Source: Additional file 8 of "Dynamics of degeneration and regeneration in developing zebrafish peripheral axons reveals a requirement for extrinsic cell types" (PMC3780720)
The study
The authors use a two-photon laser to cut the posterior lateral line (pLL) nerve in living, anaesthetised zebrafish larvae. They film the nerve afterwards and test what surrounding cell types (leukocytes, Schwann cells, target sensory organs) contribute to the behaviour of the cut axons.

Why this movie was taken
It is the condition in which the neuromasts, the sensory organs innervated by the nerve, were targeted chemically. The larva was treated at 72 hpf with 50 µM copper sulfate, which kills most neuromast cells, and the pLL nerve was cut. It carries neuroD::GFP (pLL axons) and brn3c::GFP (neuromast hair cells); both reporters are GFP, shown in one greyscale channel. Single panel, 20X objective, each frame a projection of a confocal stack. The caption gives one frame every 20 min from 78 to 96 hpf; the file has about 101 frames, more than this implies, so the frame interval is uncertain. No clock, labels or scale bar are visible in the frames checked.

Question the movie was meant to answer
What do the cut pLL axons do over time when neuromasts have been damaged by copper, and along what paths do any neurites extend?

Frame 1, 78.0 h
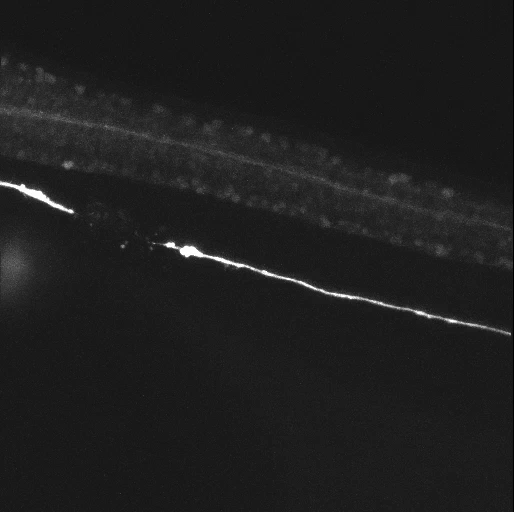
The posterior lateral line nerve carries sensory axons from a ganglion behind the ear along the flank to neuromasts, where they synapse on hair cells that detect water movement. The cell bodies lie in the ganglion, so a cut leaves a proximal stump that can regrow and a distal segment cut off from its soma. In zebrafish larvae, severed distal axons usually stay intact for hours, then fragment (Wallerian degeneration). Regrowing axons normally follow the nerve's Schwann cells. The experiment asks whether axons still cross the gap and keep to that path when copper has damaged their target organs.

The nerve has been cut recently. neuroD::GFP axons end on both sides of a gap holding only faint, ring-like material and a few puncta, probably remnants of severed axons and injured cells. The stump presumed to be proximal, on the head side, tapers to a blunt tip; the distal stump has swollen into a bulb with a fine, beaded end, perhaps from retraction and resealing. Beyond it the distal axons remain continuous, so degeneration has not visibly begun, and no neurite bridges the gap. The dimmer band dorsally is probably spinal cord. No hair-cell cluster is evident, which fits copper damage but could simply mean no neuromast lies in view.

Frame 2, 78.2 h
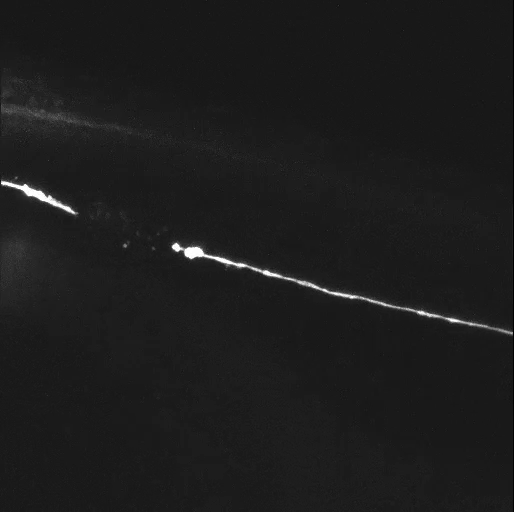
The distal stump is pulling back and rounding up at its cut end, while the cut tip of the proximal stump has yet to extend. The fine, beaded thread that reached into the gap from the distal axons is gone, leaving a compact bead joined by a short neck to a rounder main bulb. This fits withdrawal of the thin end into the stump, though it could also have broken off. Underneath, calcium entering at the cut probably dismantled the local cytoskeleton, letting membrane tension draw the ends into bulbs as they resealed; retrograde cargo stalled at the cut may add to the swelling.

The proximal tip keeps its place relative to the debris. Nearer the head, however, a minute spur now stands on the dorsal side of the axon bundle. It may be the first sprout, arising behind the cut rather than at it, or a structure that the shift in imaging depth has brought into view. The distal axons remain continuous, so this is a change at the cut end, not Wallerian fragmentation. The spinal cord's dimming most likely reflects that depth shift, not neuronal loss.

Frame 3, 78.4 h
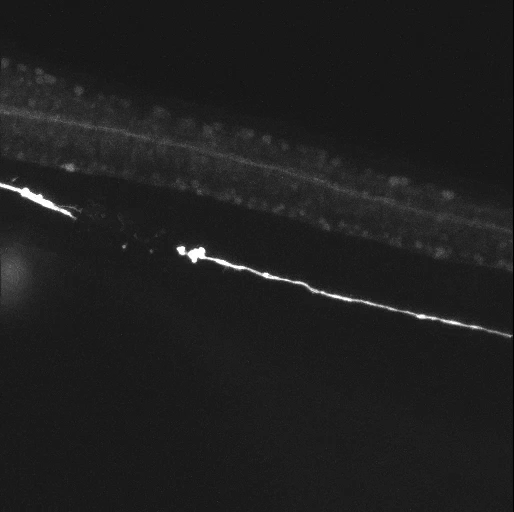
The proximal axons appear to have begun regrowing at two places. At the cut end they extend one or two fine, dim neurites from the dorsal side just behind the tip, reaching slightly past it to the edge of the debris. Nearer the head, the minute dorsal spur has lengthened although the imaged depth has returned to its first level, where no spur was visible, so it is probably a true collateral sprout. Such sprouts probably form when a resealed axon rebuilds an actin-driven growth cone and microtubules push in behind it. The main tip has barely moved, so only a few axons have started, and a fine neurite at the tip could have been missed earlier because of depth. None crosses the gap, so it is too early to say whether copper damage alters their path.

The distal bulb has become lobed, with several rounded swellings. These may be separate axon endings resealing individually, or membrane blebbing at the injured end. Beyond it the axons remain continuous, so fragmentation has not begun. The spinal cord's cell bodies and longitudinal tract are again distinct, supporting the view that its dimming was a depth effect.

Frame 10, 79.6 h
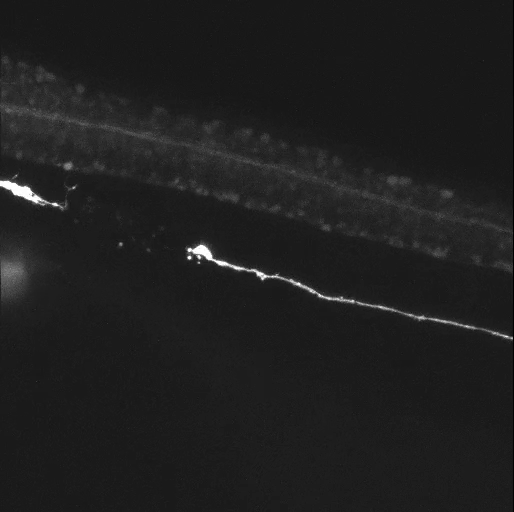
The proximal stump is now clearly regrowing, but its axons are exploring rather than advancing steadily. Neurites extended past the tip and forked: one branch turned dorsally toward the level of the spinal cord while another reached a short way into the gap along the old nerve path by about 79.3 h. The branch in the gap has since withdrawn almost to the stump. The dorsal branch keeps nearly the same reach but has forked again into a bright, short arm and a fainter, longer one. The separate headward sprout lengthened until about 78.7–78.9 h, then shortened. This fits growth cones whose actin-rich tips probe the tissue and whose microtubules fail to stabilise a path. The injured gap may lack continuous Schwann-cell guidance; whether copper contributes cannot be judged from this larva alone.

The distal bulb has compacted into a dome and drawn slightly further from the gap, leaving several small spheres beside it. These are probably membrane blebs being shed, though early local breakdown or uptake by unlabelled leukocytes is possible. The distal axons look thinner and rougher, with tiny spurs, but remain continuous, so fragmentation has not spread along them.

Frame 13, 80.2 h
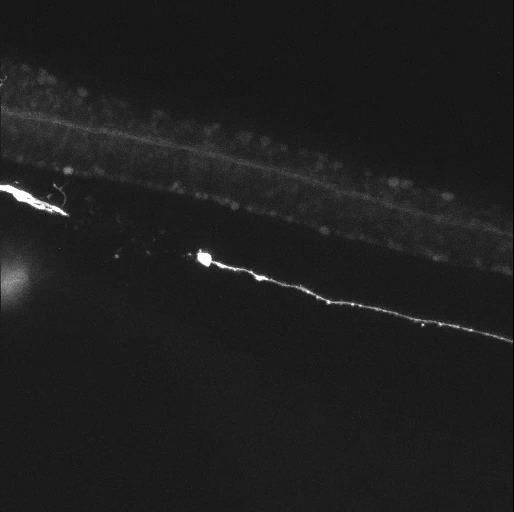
The proximal axons are gathering at the cut end without advancing, while one branch still searches dorsally. The thin tip has become a solid wedge, probably because more axons have grown up to the leading ones and perhaps adhere to them, but it ends no farther into the gap than at 79.6 h and short of the reach a single neurite had at 79.3 h. The dorsal neurite persists, yet its ending keeps being rebuilt: it arched to the level of the spinal cord's ventral edge, then forked, and now one arm bends back toward the head. Such changes of direction are expected of a growth cone without a strong guidance cue. The gap remains unbridged.

At the distal stump, the small spheres first merged into larger lumps and have now largely gone, leaving one rounded bulb. They may have been reabsorbed or taken up by unlabelled phagocytes. The distal axons show more beads and one small spot lying beside them. This could be early focal swelling before Wallerian degeneration, or accumulated organelles; the axons are still continuous.

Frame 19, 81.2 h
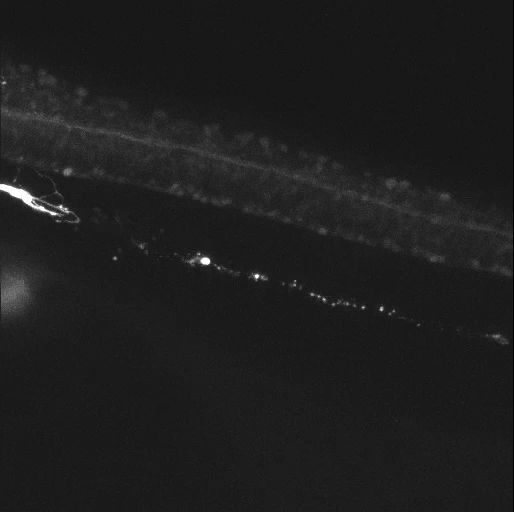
The distal axons have undergone Wallerian degeneration. They were still continuous at about 80.4 h and beaded along the whole visible length one frame later, with no consistent wave between the stump and the tail. The earlier beads therefore look like a prelude. Cut trigeminal axons of zebrafish likewise pass through a lag, near-simultaneous fragmentation and clearance (PMC7957880). In other axons such collapse follows NMNAT2 loss, SARM1-driven NAD+ depletion and calcium-activated proteolysis, probably the case here. Gaps then opened and fragments dimmed, through GFP leakage or phagocytosis. The bulb broke up, leaving one bright sphere, while debris appeared in the gap. Far distally, granular patches the size of a small cell formed on the nerve and one disappeared within an interval, as expected if unlabelled phagocytes gather fragments.

The proximal axons remain intact and keep exploring. The dorsal neurite lengthened to the level of the spinal cord's ventral edge and now arcs headward, and the sprout nearer the head has extended again toward it. At the tip, separate neurites advanced slightly but now form a hairpin instead of crossing the gap. Copper's contribution remains unresolved without an untreated comparison.

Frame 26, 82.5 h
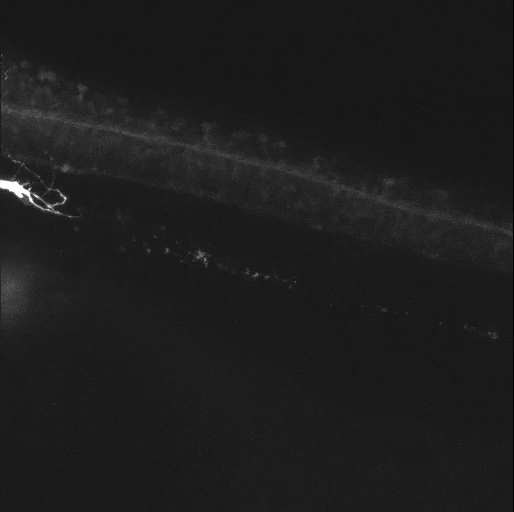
The distal nerve is now being cleared, while the proximal axons reorganise their growing ends without bridging the gap. The large sphere left from the distal bulb gave way, within one frame interval at about 81.6–81.8 h, to a cluster of small grains at the same place. It probably either ruptured or was engulfed and broken up by an unlabelled phagocyte, with the grains lying in its phagosomes; only a leukocyte marker could tell. Farther along, axon fragments grew sparse and dim. Just tailward of the grains, the vanishing fragments have uncovered a dim, diffuse body on the nerve line, either a cell holding debris or a weakly labelled cell cluster.

At the proximal tip, the hairpin collapsed and a small fragment appeared just beyond it. Similar spots then lay below the stump, progressively headward, before disappearing, suggesting shed membrane carried by a phagocyte. A new fine neurite has since entered the gap along the old path, so the hairpin was a temporary detour. Dorsally, one neurite runs headward at the level of the spinal cord's ventral edge and meets or overlaps the headward sprout, while a swollen ending nearby grew into a loop, suggesting growth continues without consistent tailward guidance.

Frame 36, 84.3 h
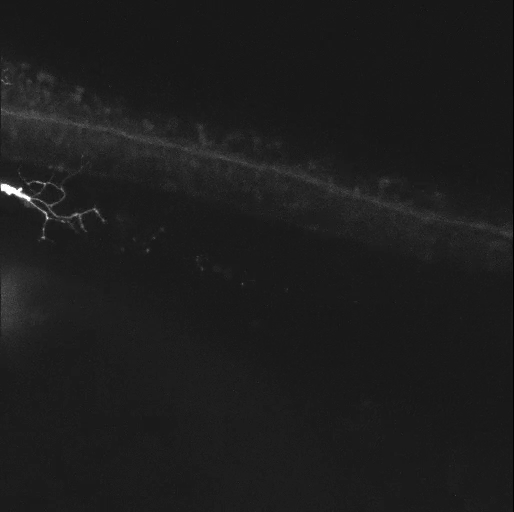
The proximal axons have shifted from a few tangled sprouts to a branching arbor that advances by trial and error. The neurite in the gap lengthened tailward and forked within about 20 min. One branch then turned dorsally while the other dipped ventral to the old nerve path. The ventral branch held for over half an hour before shortening, and the leading tip now points tailward again, farther out than before. A second ventral branch has grown from nearer the stump and ends in a small fork. Actin-rich growth cones probably split and compete, with microtubules stabilising only some branches. The dorsal loop persists and now sends fine twigs to the level of the spinal cord's ventral edge, whereas the headward neurite no longer runs as a distinct strand.

Distal debris is being cleared: the far fragments vanished first, while some grains persist near the former bulb. The spinal cord stays visible, so depth alone is unlikely to explain this. The dim, diffuse body just tailward of the grains has not gone with the fragments and has hardly moved since 82.9 h. It may be a resident structure on the nerve line, such as a damaged neuromast, or a stationary cell filled with debris. The gap remains unbridged, and copper's role is still untestable here.

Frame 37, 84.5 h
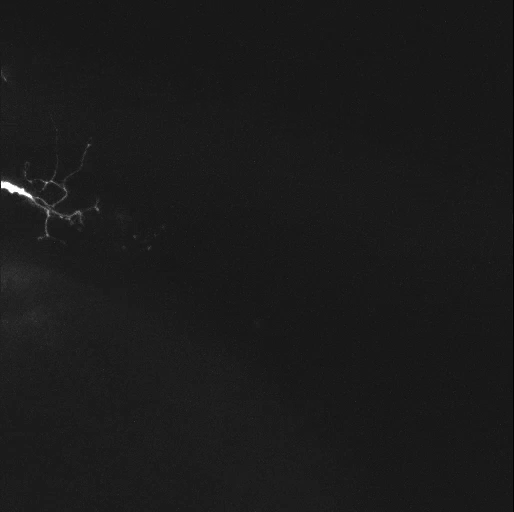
The proximal axons show a long dorsal outgrowth that deeper views had hidden. The imaged volume has moved outward, so the spinal cord has left it, yet the dorsal neurites remain visible across the cord's former position. They therefore probably run superficial to it, over muscle or under skin, and only overlap it in projection. Of the two dorsal twigs from the loop, the tailward one ends in a small swelling, probably a growth cone, while the other is a long, very thin neurite. Because both became longer in the same frame in which the depth changed, much of this apparent growth may simply be better view.

The same shift limits what can be said of the leading tip. Its bent end is no longer seen beyond the last turn, where a small fork remains, but this may be loss from the volume rather than withdrawal. The ventral branch keeps its forked end. The debris spots in the gap stay in place, whereas the grains and the diffuse body farther along the old nerve have disappeared together with the cord, which points to depth rather than sudden clearance.

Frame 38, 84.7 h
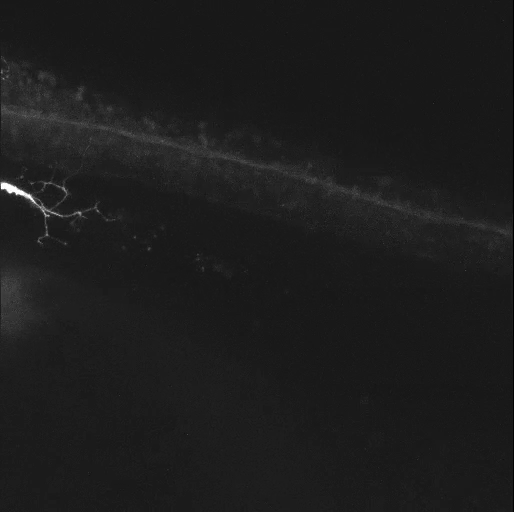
The proximal axons again reach tailward into the gap: from the fork on the leading neurite, a thin branch runs tailward and slightly ventrally toward the debris in the gap. The imaged volume is deeper again, so it may be a rapid new extension or a branch that lay out of range in the previous frame. Ventrally, the tailward arm of the forked branch is now a clearer, continuous process, perhaps because microtubules have entered it, although depth could also sharpen it. The gap remains unbridged.

The dorsal neurites fade as the spinal cord returns, supporting a course superficial to it; the loss of the long thin one therefore need not be retraction. Debris spots in the gap have stayed in place. The grains at the former bulb and the diffuse body just tailward of them are visible again in the same places, so their disappearance was a depth effect and clearance is incomplete.

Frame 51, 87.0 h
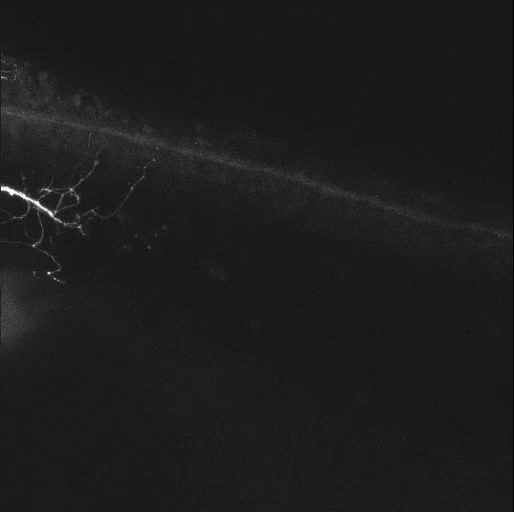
The proximal axons have moved from probing to sustained outgrowth, but mostly away from the old nerve path. The thin tailward branch proved to be a real extension: before reaching the debris its growth cone turned sharply dorsally, by the next frame, then kept lengthening to the level of the spinal cord. Ventrally, one arm of the forked branch grew away from the nerve and bent at its tip, while the other ran headward out of view; another ventral sprout arose nearer the stump. The dorsal loop also sent out a longer neurite.

Several of these branches have persisted for over an hour, so microtubules have probably invaded them, though that does not make them permanent. Their beads probably hold transported organelles, since the neurites are still growing. The bright trunk now extends farther tailward, probably as more axons join it.

Debris spots in the gap remain. The grains at the former bulb faded from view by about 86.1 h while the spinal cord stayed visible, favouring clearance, but the diffuse body just tailward of them persists with little change in brightness. That separates it from the fragments. It has no rosette of bright hair cells, so it could be a damaged neuromast or a debris-laden cell. The gap is still unbridged, perhaps for want of continuous Schwann-cell guidance.

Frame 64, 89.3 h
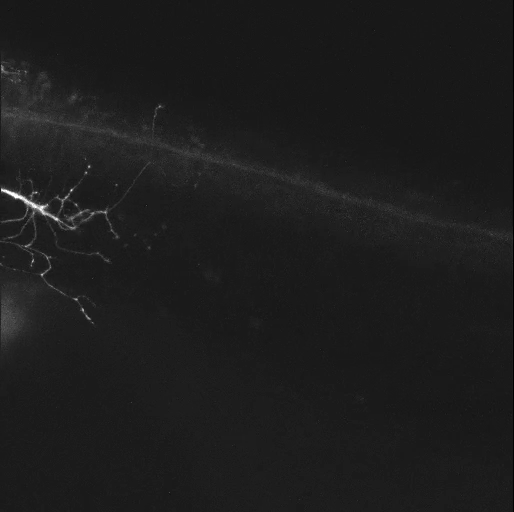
The proximal axons are extending in several directions while pruning other branches. Ventrally, the forked branch grew steadily away from the nerve and forked again, while a new sprout from the stump ran tailward, then stalled with a small, changing terminal fork. The loop's dorsal neurite reached the level of the spinal tract at about 87.4 h and held there for roughly half an hour. It then shortened quickly to a bright bead by about 88.4 h, and it has stayed near that length. Its adhesions may have failed and its microtubules become unstable, so a branch that lasted over an hour could still be lost.

The longest dorsal neurite thinned and, at its bend, gave rise to two faint continuations. One lies in line with it and rises past the spinal tract; the other curves tailward and ventrally from about 88 h. Both probably belong to the same neurite, passing partly outside the imaged depth.

Near the start of that neurite, a short-lived dorsal sprout vanished, while another has just grown tailward and ventrally to the margin of the debris in the gap. The old route is therefore still being sampled, but nothing yet continues beyond it.

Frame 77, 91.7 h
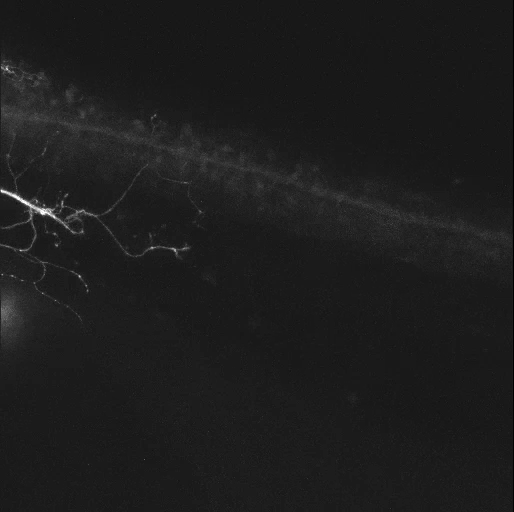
The proximal axons have now reached the site of the old distal stump: the neurite that had stopped at the debris margin lengthened, hooked dorsally, split into several tips, then kept mainly the tailward one. Growth-cone splitting followed by selective stabilisation probably produced this. The debris spots were mostly passed rather than consumed; some dimmed or were covered by the neurite, but others remain beside it. A short distance ahead, the dim, diffuse body on the old nerve line is still present, so the axons are nearing the one persistent structure there. Whether any Schwann cells survive between them cannot be seen.

The long dorsal neurite now runs continuously from its bend tailward, forks, and sends one arm back ventrally. Its other continuation, above the spinal tract, has shortened.

Elsewhere, the stalled ventral sprout withdrew to a small fork and the loop's dorsal twigs collapsed, while a forked dorsal sprout and a new ventral branch grew. The longest ventral neurite extended farther, then became dim, beaded and shorter. This could be withdrawal, but it also looked shorter earlier when the imaged volume shifted deeper, so loss is unproven.

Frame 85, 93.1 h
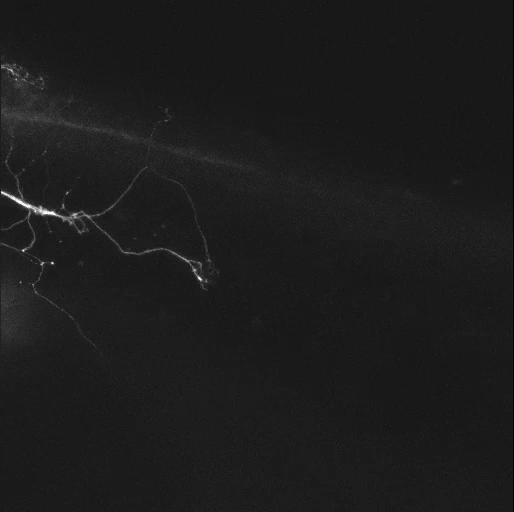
Two branches of the regrowing axons have converged tailward of the old distal stump, at the dim, diffuse body that has lain on the old nerve line since the fragments cleared. The leading neurite forked as it advanced; its dorsal arm met or overlapped the descending arm of the long dorsal neurite at about 92.0–92.2 h. The leading growth cone then turned ventrally onto the body and brightened, while the descending arm extended beside it and straightened from a kinked course, probably under growth-cone traction. The body may therefore present a local cue, either a damaged neuromast's surviving cells or Schwann-related cells. After copper, regrowing lateral-line endings are reported to contact supporting cells first (PMC9789251). The identity of this body is a guess, and overlap in projection could mimic contact.

Ventrally, one arm of the forked branch shortened steadily behind a bright, swollen tip, as expected when microtubules and membrane withdraw, and a headward arm also pulled back or broke. The longest ventral neurite reappeared at greater length within one interval as the depth changed, so its apparent shortening was probably a depth effect. A faint segment joins the dorsal bend to the tip above the spinal tract, making that too a branch of the long dorsal neurite; its tip keeps reshaping.

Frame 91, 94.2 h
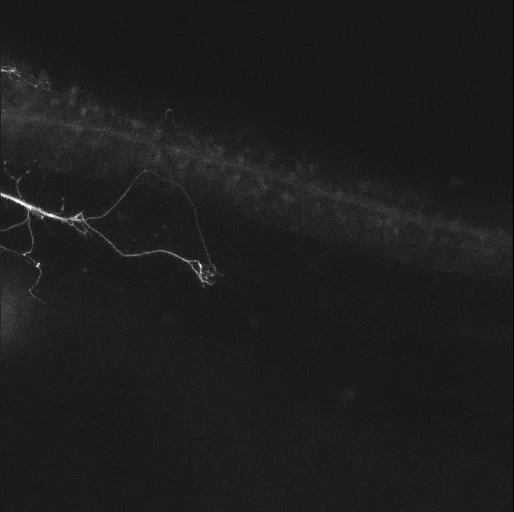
The leading axons have stopped advancing and are branching in place where the two neurites converge, over the site of the diffuse body tailward of the old distal stump. Their bright tip opened into a compact tangle of short, reshaping branches whose centre has stayed within a small area since about 93.3 h. One branch probed ventrally until about 93.8 h, then withdrew. Actin-driven splitting probably continues there without microtubules stabilising one exit. Stopping and arborising on this spot is what axons might do on reaching a target, perhaps surviving neuromast support cells, or a Schwann-cell remnant. Neither is labelled. The body had not brightened while it was visible, and no brn3c::GFP hair cells are evident, so innervation of a neuromast cannot be claimed.

Elsewhere, pruning dominates. The retracting ventral arm has drawn its swollen tip back to the branch point, completing the withdrawal noted earlier. The tailward arm of the forked dorsal sprout also shortened; since it was still long in an earlier, similarly deep volume, this is probably real. The longest ventral neurite shortens and lengthens with depth, so its apparent loss is not evidence of retraction. Above the spinal tract, the dorsal tip has changed from a fork to a hook without advancing.

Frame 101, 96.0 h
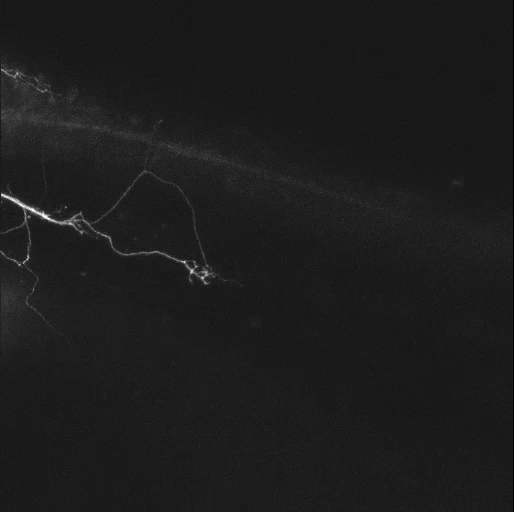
The leading axons remain anchored in their arbor at the site of the diffuse body while sending a thin neurite tailward. This exit first appeared around 94.2–94.4 h, then varied in length and shape; now it is longer but dim, so few microtubules have probably entered it. It points tailward roughly parallel to the former nerve. The leading neurite, straight just beyond the stump until 94.7 h, became kinked by 95.1 h, perhaps because traction relaxed or axon was added while the arbor stayed fixed.

Near the stump, the forked dorsal sprout withdrew almost completely, and a short sprout was reduced to an isolated bead. Ventrally, the bright retraction bulb dimmed, probably as its contents were reabsorbed, while the longest neurite was again traced well beyond its bend, consistent with a depth effect.

By 96 h, these axons have regrown past the old distal stump by divergent routes and have settled on a structure that lay on the old nerve line. That probably marks a return to the path at one point, but growth along it has only begun and contact is not proved. Whether copper caused the detours needs an untreated comparison.

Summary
The pLL nerve carries sensory axons from head-side cell bodies to neuromasts, so cutting it separates growing proximal axons from dying distal ones. Times assume the 78–96 h range; the frame interval is uncertain.

At first the distal stump retracted into a bulb while its axons stayed continuous (78–80.4 h). They became beaded along the visible length within one frame (80.4–80.5 h) and broken by 81.2 h, consistent with Wallerian degeneration. Debris was gradually lost, uncovering a dim, diffuse body on the old nerve line that persisted.

Proximal axons sprouted from about 78.2–78.4 h, both at the cut and nearer the head. By 84.5 h they formed a branching arbor, and by 89.3 h branches reached dorsally to the spinal cord level, ventrally, and to the debris in the gap. Growth cones repeatedly forked, turned and withdrew. A leading neurite reached the old distal stump by 91.7 h and passed it soon after. From about 92.0–92.2 h it converged with, or overlapped, a branch that had looped dorsally. Both ended at the diffuse body in a compact arbor, which at 96 h sends one thin neurite tailward.

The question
The movie answers descriptively, and only partly. The cut distal axons degenerate, while proximal axons regrow. Their neurites leave the old path dorsally and ventrally (84.5, 89.3 h), many withdraw, and at least one crosses the gap by a bent route (91.7–96 h). It stops and arborises on a spot that lay on the old nerve line, so it has probably rejoined the path at one point; further regrowth along it has barely begun.

The movie cannot show that copper caused the wandering. No hair-cell rosette appears, which fits copper damage, but neuromasts, Schwann cells and leukocytes are not marked, and depth shifts hide some neurites. In the study's other movies, a single cut axon without copper regrew along the old line, whereas a leo1 mutant also sent looping and ventral neurites. These are single larvae, so they set no rate. Elsewhere, pLL axons lacking Schwann cells strayed dorsally or ventrally (PMC7957880), so damage to glia is one alternative to loss of neuromasts.

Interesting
1. Two branches took separate routes, then met and arborised on the same dim body, which had stayed near the old nerve line for about nine hours. In a companion hair-cell-ablated larva, a similar dim body beside the old nerve brightened several-fold into hair cells; here it stayed dim. It may be a neuromast that lost its hair cells, as regrowing endings are reported to contact supporting cells first after copper (PMC9789251), or a debris-filled cell. I am confident that axons stop there, less so of its identity or of contact. Labelling support cells and Schwann cells with single axons would test this.

2. The distal axons collapsed nearly together after a lag of over two hours, although they had been cut at the same time. This suggests a shared degeneration programme, such as SARM1 activation; a wave faster than one frame is possible. Confidence in the abrupt collapse is high, in the mechanism low. Faster imaging with calcium reporters and *sarm1* mutants would help; comparing copper-free larvae would reveal any effect on timing.

3. Fine neurites near the spinal cord's dorsal edge, entering from the head side, were absent at 78 h and reached progressively farther tailward by 96 h. In the hair-cell-ablated larva, a dorsal branch crosses the cord to a dorsal neuromast in a similar position, so these may be endings of that branch regrowing after copper, which makes lateral-line terminals retract (PMC9789251). Growth is likely, identity unproved. Wider imaging and photoconverting the pLL ganglion would trace their origin; uncut larvae would show whether injury matters.

